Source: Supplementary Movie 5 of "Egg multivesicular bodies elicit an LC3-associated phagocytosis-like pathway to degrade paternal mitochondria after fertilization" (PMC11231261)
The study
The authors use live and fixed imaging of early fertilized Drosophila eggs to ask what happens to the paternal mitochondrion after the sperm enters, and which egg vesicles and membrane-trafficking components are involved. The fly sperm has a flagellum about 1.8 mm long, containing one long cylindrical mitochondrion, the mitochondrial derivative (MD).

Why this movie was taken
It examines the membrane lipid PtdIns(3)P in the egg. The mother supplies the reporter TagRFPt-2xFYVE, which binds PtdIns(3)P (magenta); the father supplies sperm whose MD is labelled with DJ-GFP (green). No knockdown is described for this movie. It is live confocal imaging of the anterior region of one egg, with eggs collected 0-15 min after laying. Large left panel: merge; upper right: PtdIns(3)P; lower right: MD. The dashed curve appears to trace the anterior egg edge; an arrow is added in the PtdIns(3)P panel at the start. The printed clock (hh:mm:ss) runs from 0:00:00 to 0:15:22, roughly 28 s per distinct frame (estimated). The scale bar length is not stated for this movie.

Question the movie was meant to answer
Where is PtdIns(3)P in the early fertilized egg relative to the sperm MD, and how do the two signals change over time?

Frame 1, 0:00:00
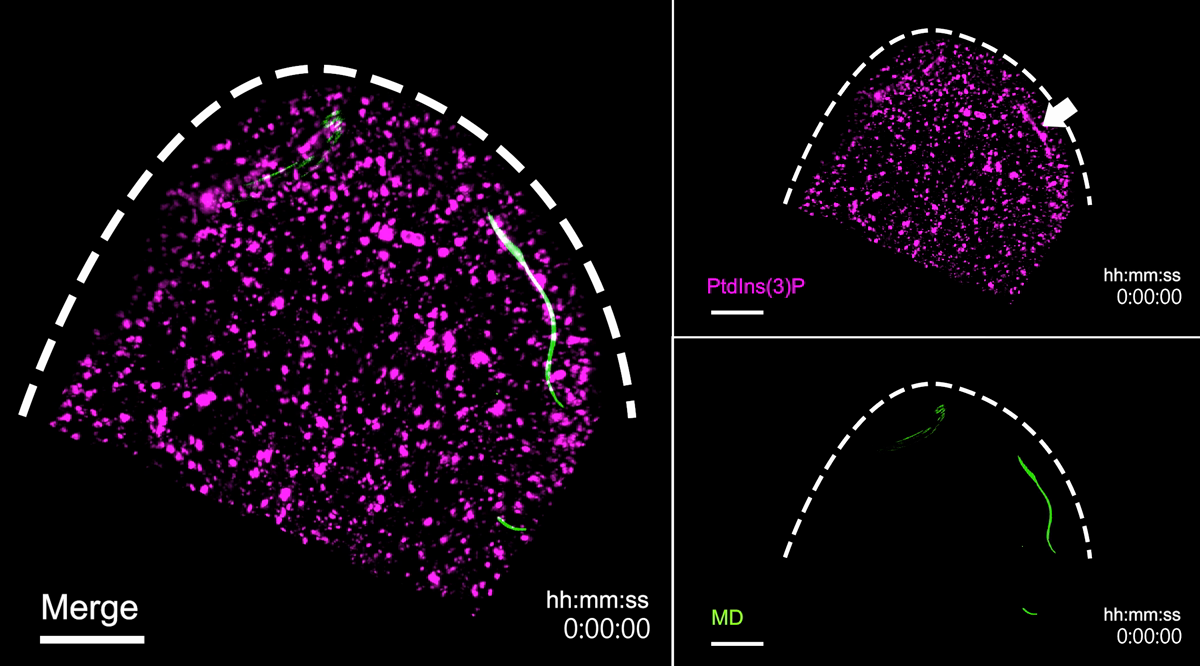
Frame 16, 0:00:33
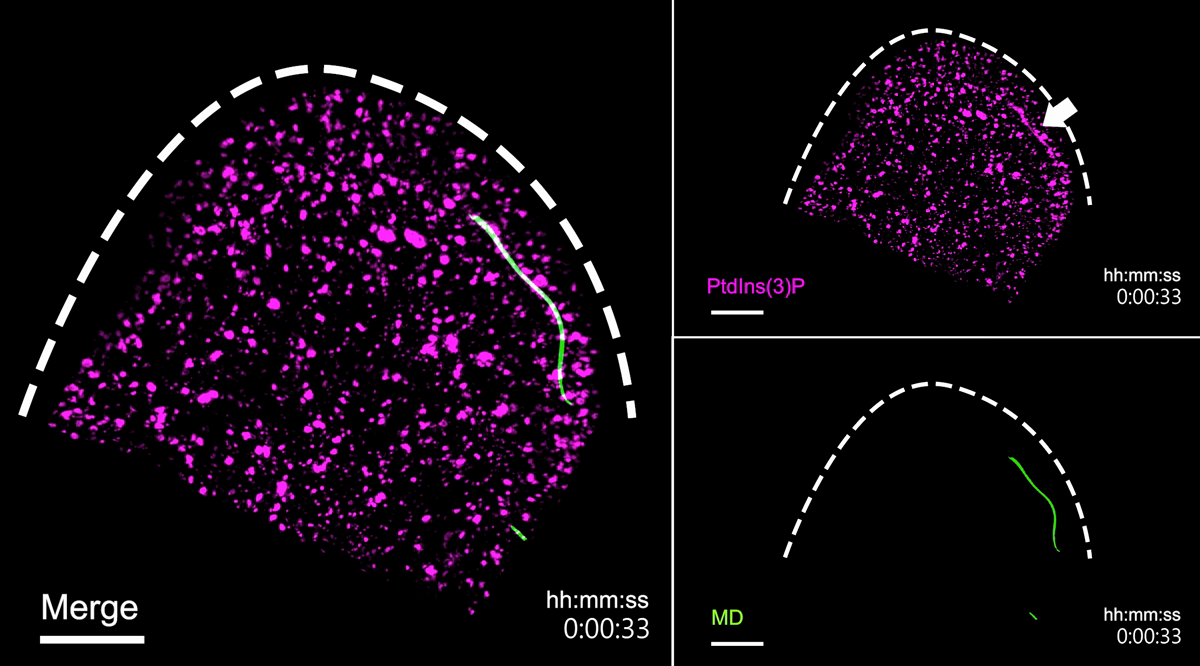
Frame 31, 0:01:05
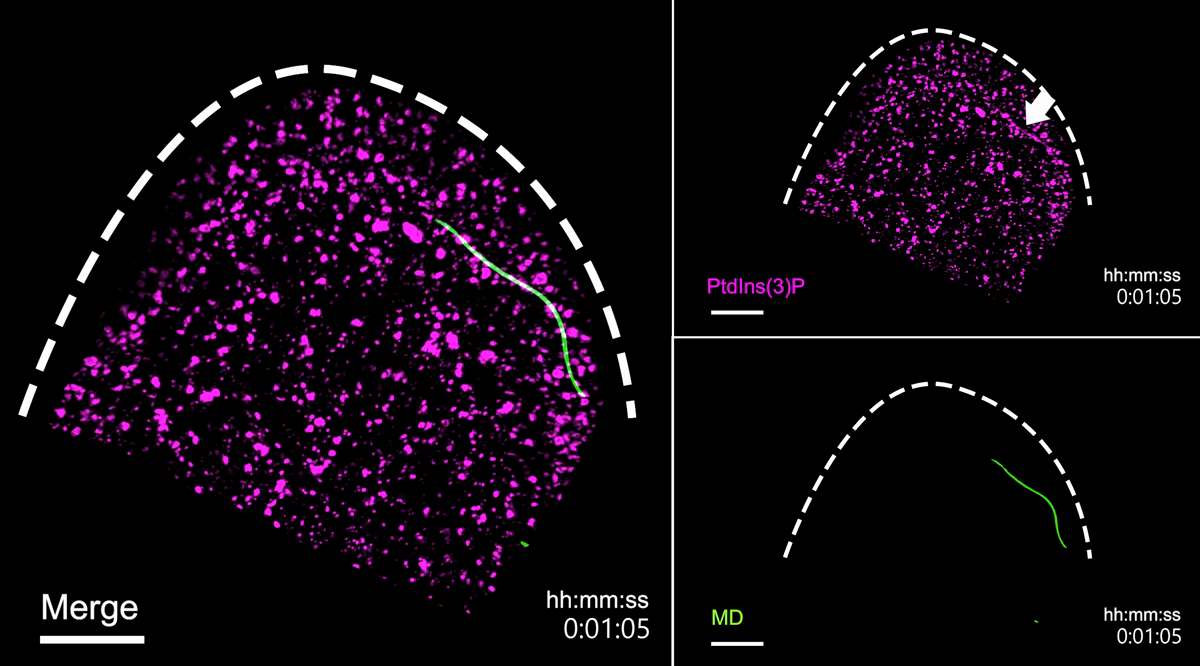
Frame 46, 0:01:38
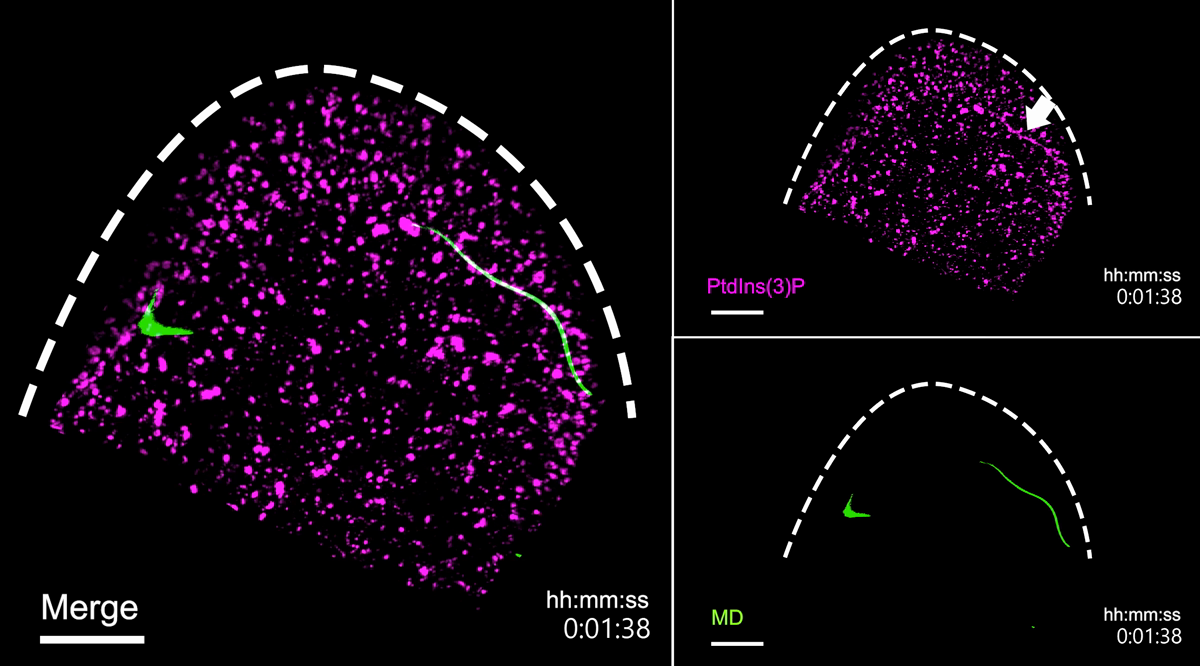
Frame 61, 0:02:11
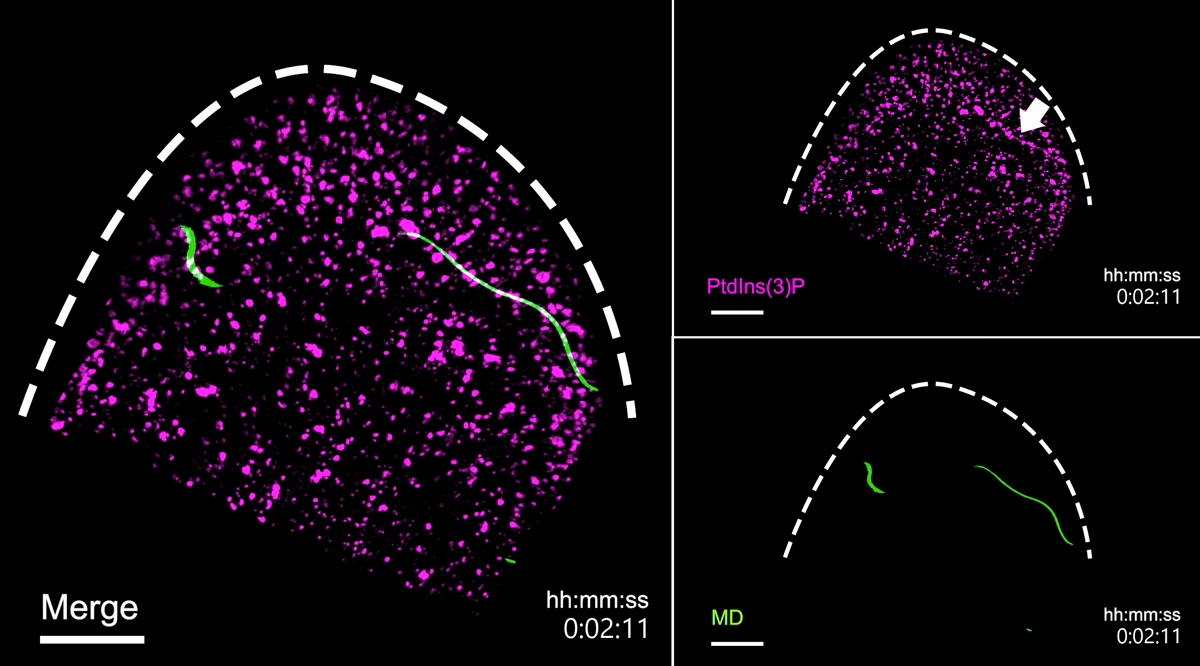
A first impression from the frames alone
PtdIns(3)P is lost from one MD stretch within about six minutes, before any visible MD breakup. Frames: the reporter forms a near-continuous line on the cord at the start, is segmented by about 0:01-0:02, spotty by 0:04:55, and near chance overlap by 0:06:34. DJ-GFP stays continuous and peripheral PtdIns(3)P bodies keep their brightness, so general bleaching does not explain the loss. Known: PtdIns(3)P on phagosomes and endosomes is often transient and is turned over as they mature. Inference: the MD may pass through a short PtdIns(3)P-positive stage that ends before its breakdown. It may already have been under way when imaging began. A different, less coated length of MD moving into the section could give the same decline.

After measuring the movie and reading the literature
Lipid mark fades from some sperm-tail stretches
In two freshly laid fly eggs, a lipid signal faded to background within five to seven minutes on two of the four sperm-tail stretches that could be followed, before the sperm's mitochondrion broke up, but other vesicles dimmed too and bleaching could not be ruled out.

A fly sperm's long mitochondrion is wrapped in the egg by a vesicle sheath and later destroyed. The paper shows that the sheath carries Rubicon and the lipid PtdIns(3)P. The claim here is that the lipid leaves before the mitochondrion breaks up. The tests that would settle the cause, raw stacks with a bleach control and depletion of lipid-removing enzymes, cannot be run on these files.

What is seen is a decline. In this movie the reporter covers 74% of the right-hand stretch at the start against 18% by chance, and reaches chance at about seven minutes. Spots riding on the cord let me align frames, and a common stretch loses its coat, so a bare length sliding into view is unlikely. The first step and two late ones aligned no better than a null. The green mitochondrial signal stays continuous, though it fades.

The first reader's control does not hold. Over 330 s cortical vesicles fall to about 71% and interior ones to about 36%, against about 27% on the mitochondrion. The loss is far larger than at the cortex but only a little larger than in the interior. The movie is also clipped and saturated. A second strand is nearly bare when it appears, and its signal rises again at the end.

Movie 6, a second egg with Rubicon and the lipid reporter, gives a partial repeat. All three strands end lower. One reaches zero in about 4.5 minutes while keeping about 60% of its Rubicon. One keeps about a quarter of its lipid signal. One first rises, and ends with nearly its starting lipid-to-Rubicon ratio. Pooled intervals for the lipid overlap. I first read the rising diffuse reporter as release from membranes, but diffuse Rubicon rises as well, so that argument is weak.

So 2 of 4 followed stretches, in two eggs, lose the signal to background. I put genuine short-lived lipid on the sheath, within a wider interior decline, at about 45%, with bleaching and display effects the main rival at about 30%. Cause, enzyme and order relative to Atg8a are untested.

The paper reports presence and Rubicon dependence; Fig. 5 has single time points and a yes/no count. That about half of young control eggs score positive fits a short stage or weak detection. Transient PtdIns(3)P on worm phagosomes is well established, so this is at most a new setting for a known behaviour. The point worth testing is loss of lipid with Rubicon retained, which was complete in one strand of one egg.

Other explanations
1. Photobleaching plus display cut-off and saturation, about 0.30. For: Movie 5 background is clipped to zero, FYVE bodies and DJ-GFP also dim, interior bodies fall nearly as far as the MD. Against: the cortex keeps 71% against 27% on the MD, while a uniform gain/offset model makes the MD survive at least as well as the bodies; in Movie 6 one branch reaches zero while bodies remain. Depth-dependent bleaching is not excluded.
2. Egg-wide fall of PtdIns(3)P through mounting or imaging stress, or probe competition, about 0.10: real but not a step in MD removal. Not testable.
3. Focus or depth change, about 0.10. For: the cord thins and turns. Against: most loss follows 132 s at constant width; Rubicon still marks the Movie 6 branch.
4. A less coated length slides in, about 0.05. Against: common stretch loses its signal; alignment of the first step was at null level.
5. Chance overlap with vesicles as the source of the early line: rejected.

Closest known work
Nearest opened: PMC3260314 (passages). On C. elegans cell-corpse phagosomes 2xFYVE shows a first PtdIns(3)P wave of about 10-15 min, a gap of about 10 min and a weaker second wave, with MTM-1 needed for turnover. Same: a transient FYVE mark while cargo is intact. Different: egg vesicle sheath on a sperm tail, Rubicon imaged alongside. Left as new: only the setting, and in one branch of one egg the loss of FYVE with Rubicon retained.
PMC11231261 (source, opened): presence and Rubicon dependence, no loss.
PMC10227080 (passages): Drosophila glial LAP; cites the two waves, no FYVE time course in the passages read.
Searches listed no paper on FYVE kinetics on fly sperm; PMC10874384 (worm allophagy) not opened.

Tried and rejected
Sliding in of a bare length and chance overlap: rejected. Stable bodies as a bleaching control: failed, they dim. Body tracking for a bleach factor: unusable, links lost and size selection biases it. Rising diffuse FYVE as proof of release: dropped, diffuse Rubicon rises too. Left strand as within-egg control: low on arrival, later rises at the end. Movie 2 Rubicon on MD: 71, 81, 81, 85, 95 over roughly the first 16 min, then falls; traces are chosen by MD brightness. Movies 7 and 8: viewed, not measured.

